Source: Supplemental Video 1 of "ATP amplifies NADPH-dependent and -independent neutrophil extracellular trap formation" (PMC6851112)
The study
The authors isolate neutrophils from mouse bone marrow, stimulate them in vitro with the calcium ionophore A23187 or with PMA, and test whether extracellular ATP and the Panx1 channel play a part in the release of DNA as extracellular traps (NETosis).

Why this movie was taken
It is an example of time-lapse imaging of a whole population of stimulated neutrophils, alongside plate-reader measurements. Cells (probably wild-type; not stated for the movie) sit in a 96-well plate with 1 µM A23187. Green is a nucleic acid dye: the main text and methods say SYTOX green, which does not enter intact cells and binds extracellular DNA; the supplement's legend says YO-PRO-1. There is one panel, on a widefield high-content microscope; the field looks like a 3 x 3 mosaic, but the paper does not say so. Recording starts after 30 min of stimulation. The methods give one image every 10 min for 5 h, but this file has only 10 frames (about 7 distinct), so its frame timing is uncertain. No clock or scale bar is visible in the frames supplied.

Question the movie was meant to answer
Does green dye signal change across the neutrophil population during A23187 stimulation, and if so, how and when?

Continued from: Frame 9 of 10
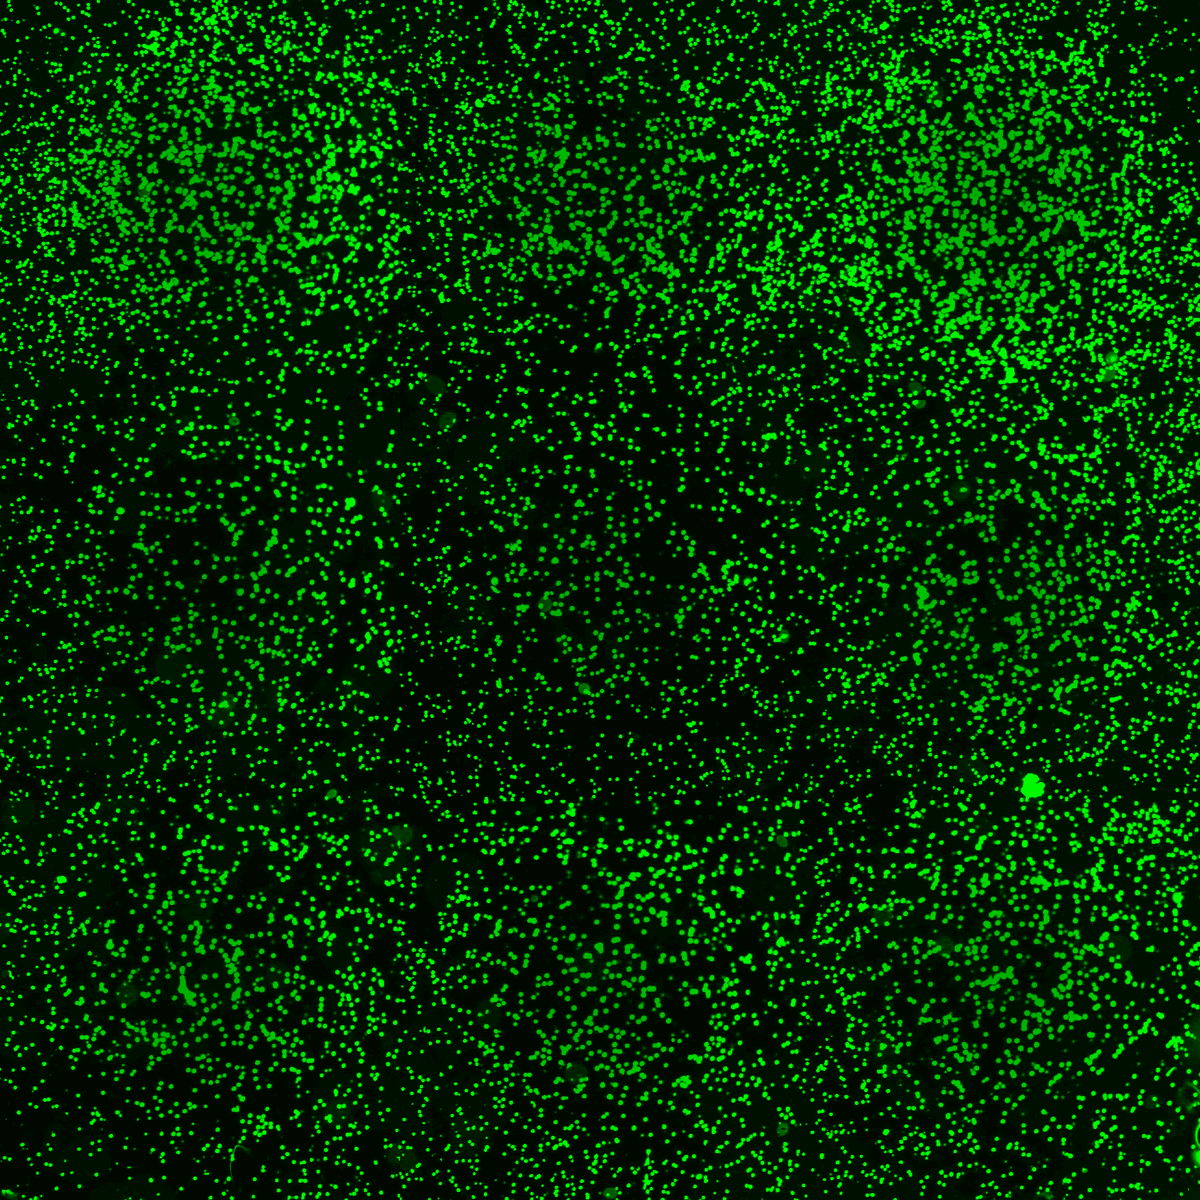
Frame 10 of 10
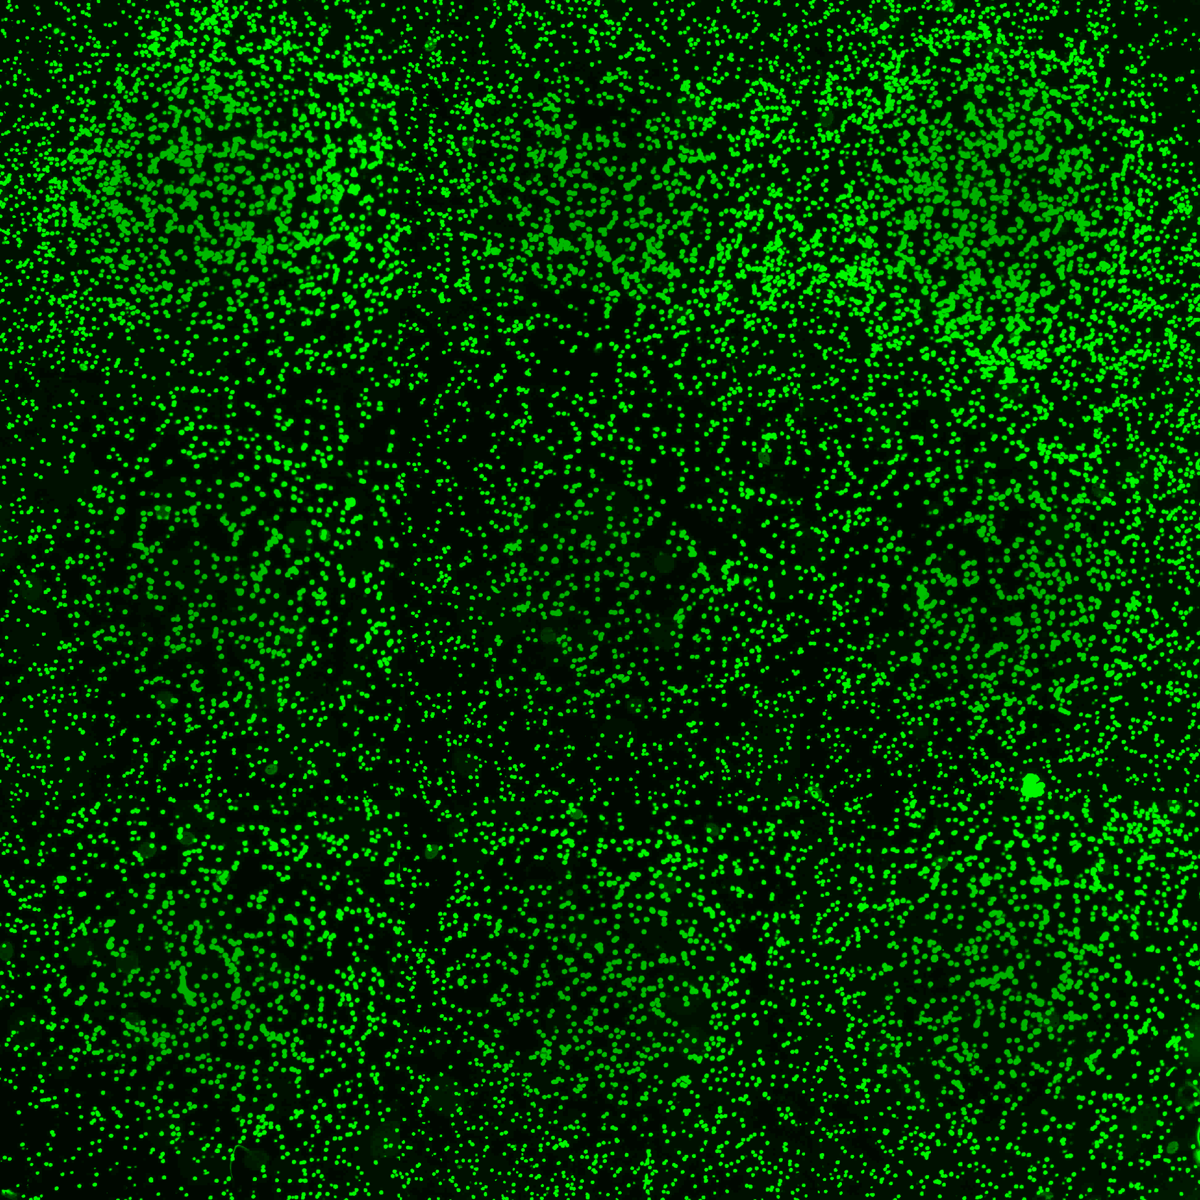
More neutrophils lose their barrier to the dye by the last frame, so the calcium load is still claiming cells when the recording ends. Positives rise by about a tenth, to roughly 12,800, in crowded and sparser areas alike. Recruitment has slowed in number as well as in proportion: this step adds little more than half as many new cells as the one before. Sparse areas, where few cells touch, slow just as much, so undercounting in clusters is not the main reason. The susceptible pool may be running down, but uncertain frame timing and the continued gain mean a plateau is not shown.

Across the movie, the population signal grows mainly because individual cells switch at different times and then stay lit in place. Their chromatin remains in compact, rounded bodies, even where neighbours touch. A rising plate-reader signal could therefore come largely from permeable cells that still hold their DNA. Citrullinated histone alone would not separate NETosis from calcium-driven lysis, because ionophores citrullinate proteins massively in either case (PMC5095114). High-resolution imaging of DNA spread outside cells together with granule proteins would help more, and a role for ATP would need Panx1 loss or blockade.

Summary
Neutrophils carry chromatin they can expel as traps. A23187 loads them with calcium, which in other work hyperactivates PAD4 and related enzymes and can end in membrane failure and DNA release (PMC5095114), though inhibiting these enzymes did not stop A23187-induced traps in human cells (PMC5496738). Dye-positive cells here are those whose nucleic acid the dye can reach: leaky or ruptured cells if it is SYTOX, or possibly channel-open cells if it is YO-PRO-1.

At frame 1, after about 30 min of ionophore, about 1,350 scattered cells are already positive, including perhaps some killed during isolation. They increase slowly to frame 4 (about 2,100), then by half into frame 5, three-quarters into frame 6 and nearly half into frame 7. Growth then falls to about a quarter, a fifth and a tenth, ending near 12,800, roughly ninefold above the start. Cells switch at different times, almost all stay lit in place and keep their DNA in compact bodies. All ten images differ, but frames cannot be converted reliably to minutes because the 10-min spacing is only nominal for this file.

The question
The movie partly answers it. It clearly shows the dye signal increasing across the population, mainly because more individual cells become positive. The rise is asynchronous, has no obvious travelling front, and is proportionally similar in crowded and sparse regions.

The "when" is answered only in frame order: a slow start, most new cells per frame between frames 5 and 9, and slowing into frame 10 without a demonstrated plateau. The responding fraction is unknown because unlabelled cells are unseen. With no unstimulated control, death in culture cannot be subtracted. Nor does the signal alone establish NETosis or test ATP or Panx1. Bright spots are clipped, so the number of positive cells is sounder evidence than their brightness or apparent size.

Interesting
1. Most positive cells keep compact DNA through frame 10. Much of the bulk signal could therefore come from permeable cells rather than spread traps. Confidence is moderate, since thin traps may be undetectable here. High-magnification imaging of DNA with granule proteins, and release of DNA by nuclease, would test it.

2. Cells given the same ionophore cross the threshold at widely different times (frames 1 to 10), and each new spot then brightens and broadens over two or three frames. Maturity, PAD4 content or calcium-pumping capacity could set the delay. Gradual leakage could explain the filling; chromatin swelling after dye entry is possible but hidden by clipping. Tracking all cells with a membrane-permeant nuclear dye and a calcium indicator, at an exposure that avoids clipping, would test both.

3. Crowded regions add the most cells simply in proportion to how many lie there. Taking cells positive by frame 10 as the responsive pool, new responders were at most marginally more surrounded by positive neighbours than those responding later. Strong short-range recruitment through ATP is therefore unlikely, but a weak or well-wide signal is not excluded. Comparing responding fractions across seeding densities, with apyrase or in Panx1-deficient cells, would test that.

